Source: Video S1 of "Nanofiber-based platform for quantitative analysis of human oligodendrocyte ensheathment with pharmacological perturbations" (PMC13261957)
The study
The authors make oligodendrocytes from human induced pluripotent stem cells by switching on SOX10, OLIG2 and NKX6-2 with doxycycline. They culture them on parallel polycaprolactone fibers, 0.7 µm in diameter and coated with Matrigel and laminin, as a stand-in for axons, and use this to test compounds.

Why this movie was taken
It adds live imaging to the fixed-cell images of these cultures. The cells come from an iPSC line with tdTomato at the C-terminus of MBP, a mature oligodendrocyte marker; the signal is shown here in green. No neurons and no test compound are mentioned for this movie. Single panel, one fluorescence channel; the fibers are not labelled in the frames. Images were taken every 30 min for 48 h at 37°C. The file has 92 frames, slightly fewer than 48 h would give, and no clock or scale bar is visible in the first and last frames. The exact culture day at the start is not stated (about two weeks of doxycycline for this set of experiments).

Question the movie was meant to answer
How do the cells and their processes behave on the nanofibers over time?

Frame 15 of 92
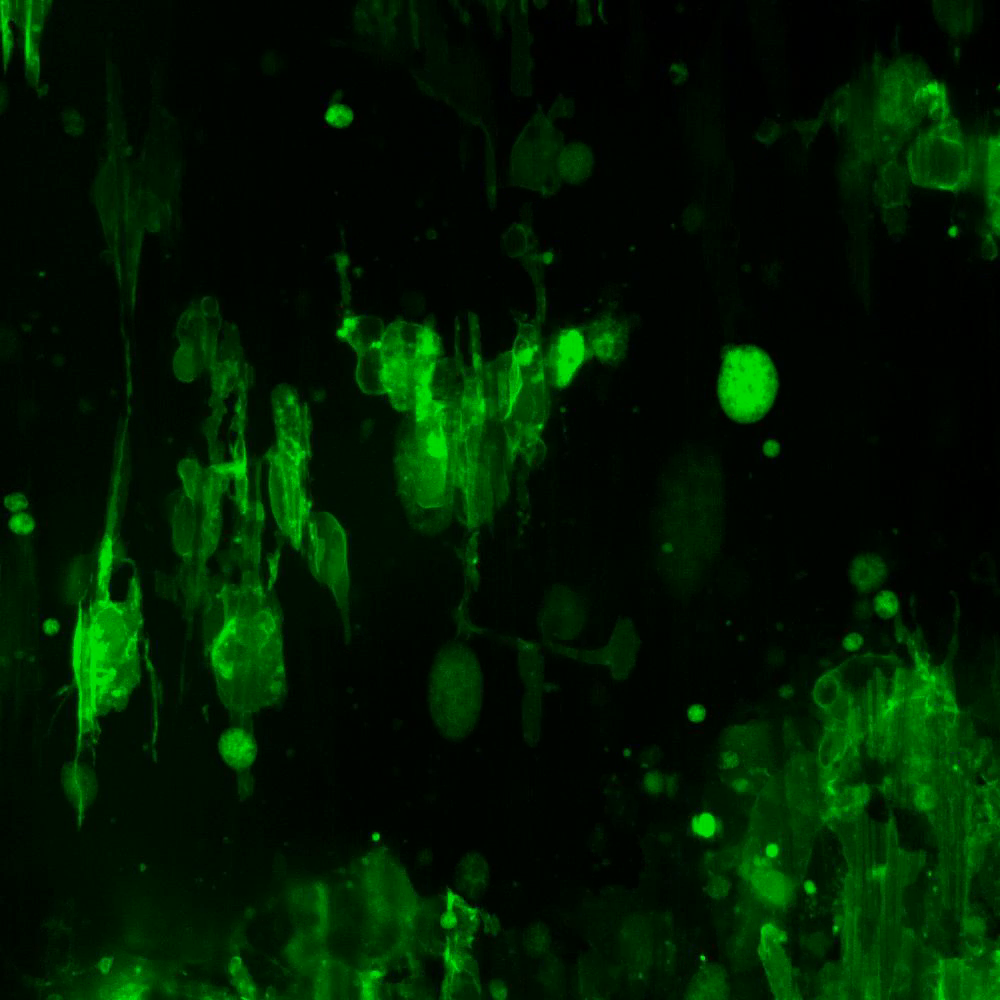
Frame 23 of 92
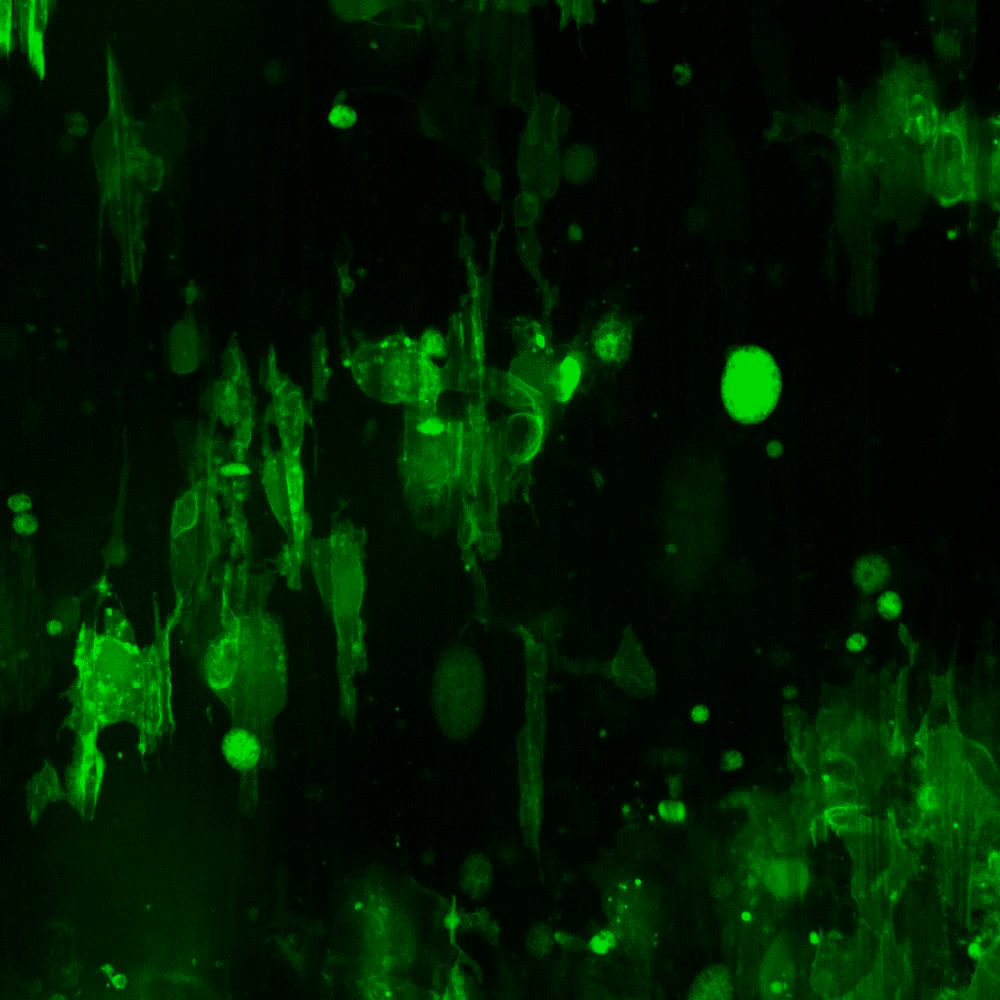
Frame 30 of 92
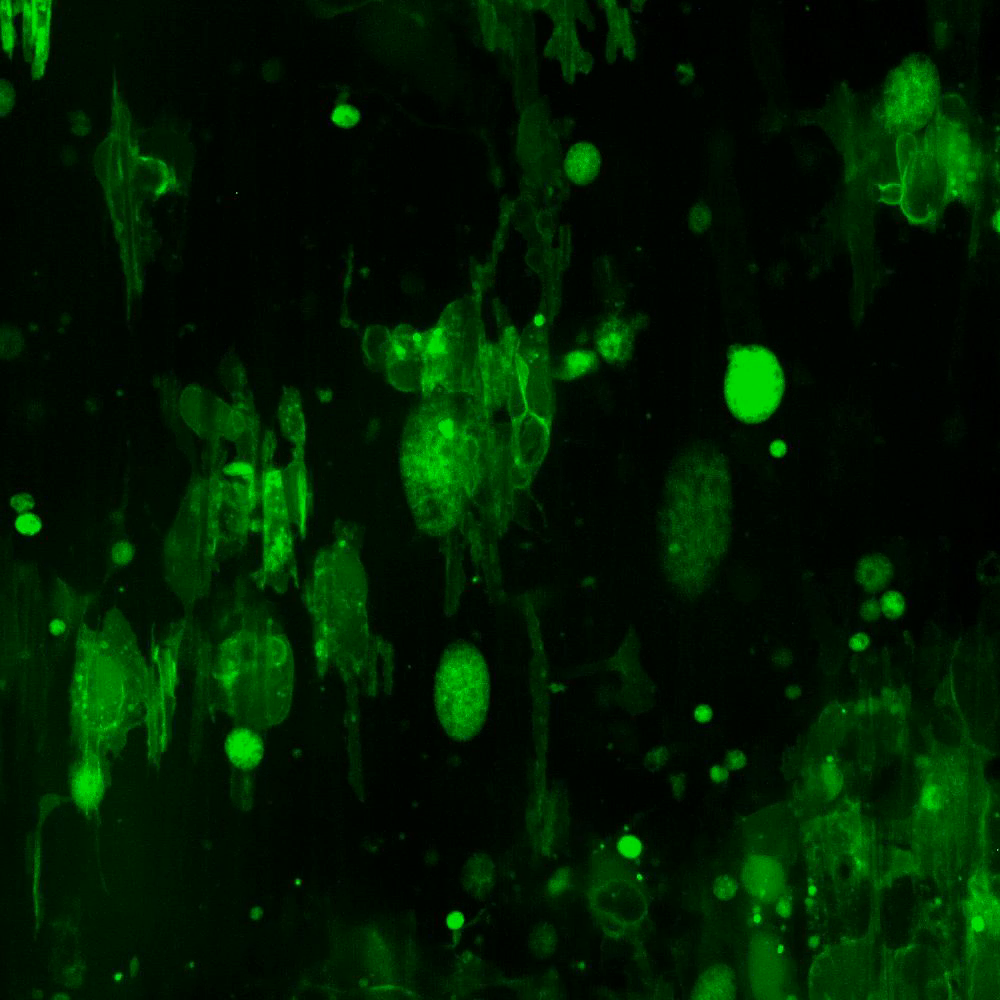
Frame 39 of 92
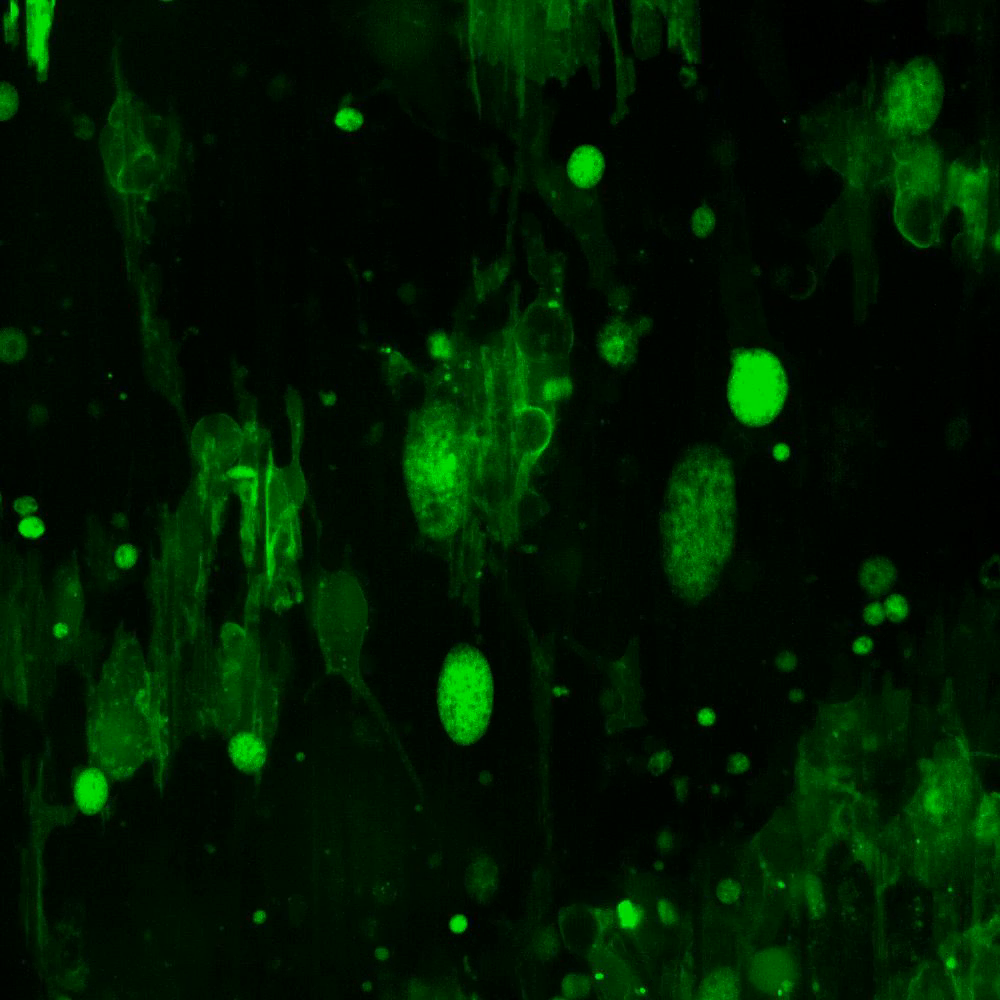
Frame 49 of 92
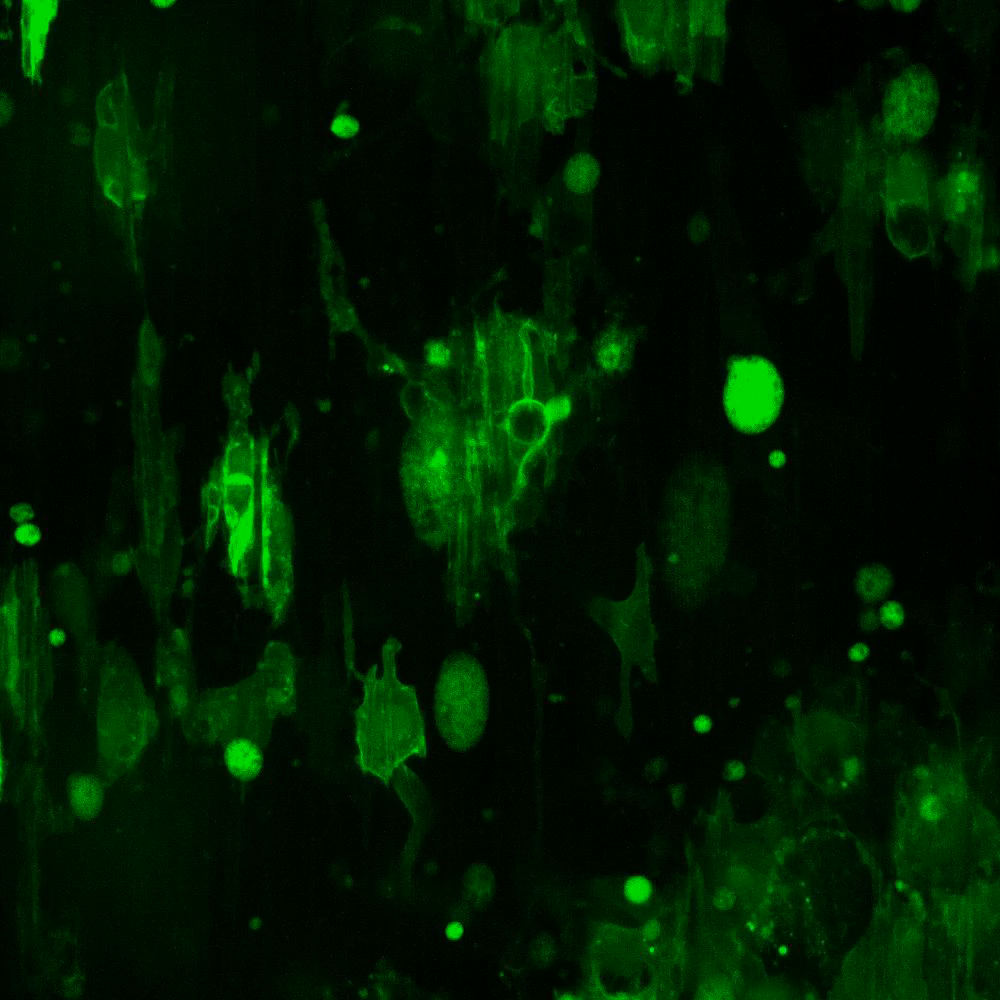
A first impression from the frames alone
A short crosswise MBP-bright bar stays fixed for about 40 h while the membrane around it is repeatedly rebuilt. Seen: a short bright bar across the fiber axis is visible from about frame 11 and sharp from 14 to 42. It merges into the bright cell from about 45 to 60. A short bar of the same orientation is exposed at the same site when that cell dims (89 to 92). By eye, its offset from the nearest mottled oval is nearly the same at frames 23, 45 and 92, so both follow only the slow drift of the field. Nearly every other off-axis contact in the movie fails. Inference: this may be a fixed anchor, such as a fiber crossing, fused fibers or a matrix clump coated with MBP membrane, around which the brightest cell gathers. A local substrate defect could decide where a cell stays. Alternatives are inert labelled debris, or a new structure that happens to form there at the end. The notes mention only a persistent bridge.

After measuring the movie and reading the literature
A tiny fixed bar sits among restless cells
One short bright bar, about 5 µm long and lying across the fibers, keeps the same place and shape for about 38 hours while labelled oligodendrocyte membrane covers, leaves and re-covers it, so it is probably something stuck to the fibers; nothing shows that it holds the cell there.

Untested first: what the bar is made of, whether a fiber crossing lies beneath it, and whether it causes membrane to stay. The movie has no fiber channel and no bleaching. The anchor tests that could be run did not support that idea.

Seen. Among membranes that move between most frames, one lens-shaped bar, roughly 5 x 1.8 µm and lying across the fibers, keeps its place. After registration on twelve static objects, the strongest crosswise ridge in its column is within 1 px of the same height in 78 of 91 frames and within 2 px in 85. Five of the six misses are frames 65-69, when bright membrane buries it; the other is frame 36. Moving membrane scores far lower on the same test (median 0.09 of frames, against 0.83 for the bar over 16-91), although the best of 200 controls reached 0.89. Shape is more telling: frame 91 matches frame 23 with correlation 0.97, and 0 of 200 membrane patches did as well. A crosswise edge is at this height from frame 1, but its shape then differs, so identity before about frame 16 is only likely. Strictly exposed frames are 74, 81, 90 and 91, three separate occasions.

Inferred. It is fixed to the scaffold. In the four exposed frames its brightness, corrected for fading of static objects, is 190, 204, 202 and 202. Neither loss nor gain is visible, which suits stuck inert material. But this covers about 8.5 h, an earlier readout was less even, and a steady living membrane would look alike. The H-shaped bridge in frames 9-13 points to a membrane origin. The paper's fixed images contain both crosswise MBP strands and stuck stained objects.

Anchor? Membrane is beside the bar 80% of the time, more than beside any of 30 other static objects. Yet the bar was noticed because a cell lay there. The membrane's centre sits 23-38 px below it and shifts from 11 px right to 23 px left of it; its sideways peak lies about 25 px to the left. Edges are not pinned there, and membrane slips off at all three exposures.

The paper describes process movement only; Figs 3, 5 and S1-S3 do not report the bar. Anchoring at fiber intersections is known for fibroblasts (PMC12300551). What remains new is one unexplained static object in one movie: a useful position marker, and a caution that a persistent MBP-bright spot need not be a stable contact.

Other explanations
(1) Functional anchor that decides where the cell stays, ~10%. For: sites 22 px above and below it are membrane-covered 80% of the time, against a field median of 3% and against at most 72% (median 18%) beside 30 other static objects. Against: the site was picked because a bright cell lay there, n=1; away from the bar, occupancy along x peaks at x ~210 (0.98), not over the bar (0.88-0.93 at 230-240), and is higher below (0.91) than above (0.72-0.80); the membrane centroid of the territory lies 23-38 px below the bar and moves from +11 to -23 px sideways; edges in the gap column range from 7 to 90 px above and 7 to 170 px below it, no lasting pinning; membrane leaves it on three of three late exposures, and for good at the end. (2) Crossing or fused fiber underneath, ~20% as the support. For: Fig. 3A and 3C show crossing fibers. Against: those are mostly shallow and long, this is ~90 degrees and 5 µm; no dark crossing line is seen. (3) Stable living bridge or MBP-rich contact, ~25%: H shape early; not excludable without bleaching. (4) A new bar at the same place by chance, <3%: NCC 0.97 with frame 23 and intermediate exposures at the same y. (5) Camera or stage artefact, <2%: it follows the field drift.

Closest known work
Nearest: PMC12300551 (opened, passages): skin fibroblasts on crossed electrospun fibers anchor, turn or bridge at intersections. Same: a local scaffold feature can hold a cell. Differs: known crossings, ~3 µm fibers, 12 h; here neither a crossing nor holding is shown. Left as new: only one static, crosswise, MBP-tdTomato-bright object in an oligodendrocyte nanofiber culture, of unknown nature. Others opened: PMC10198724, zebrafish oligodendrocytes repeatedly ensheath the same axonal domain with 80-90% loss; same idea of return to a site, no fixed bar. PMC3267745, oligodendroglial processes extend and retract; no fixed structure in the passages read. PMC5809563, glioma cell shape on one, two or orthogonal fibers. PMC6435748, MBP sheaths on nanofibers, fixed cells. PMC7617726, migrasomes on retraction fibers; lead only. Searches 16-19, 24, 25, 30, 31 (titles and abstracts) gave no report of such a bar.

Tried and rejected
First registration with hand-picked dots failed; replaced by 12 landmarks. Oval B mis-tracked at frames 20, 90, 92. Brightness as a turnover test: unusable before frame 72 (saturation); 4 clean frames after. Edge pinning: no lasting pinning. Occupancy: high beside the bar but chosen after the fact, n=1, and the membrane is not centred on it. Dark-line profile: no crossing fiber seen. Persistence detector: bar 0.83 of frames 16-91, one or more of 200 controls reached 0.89, so persistence of y alone is not unique; shape match at frame 91 is.

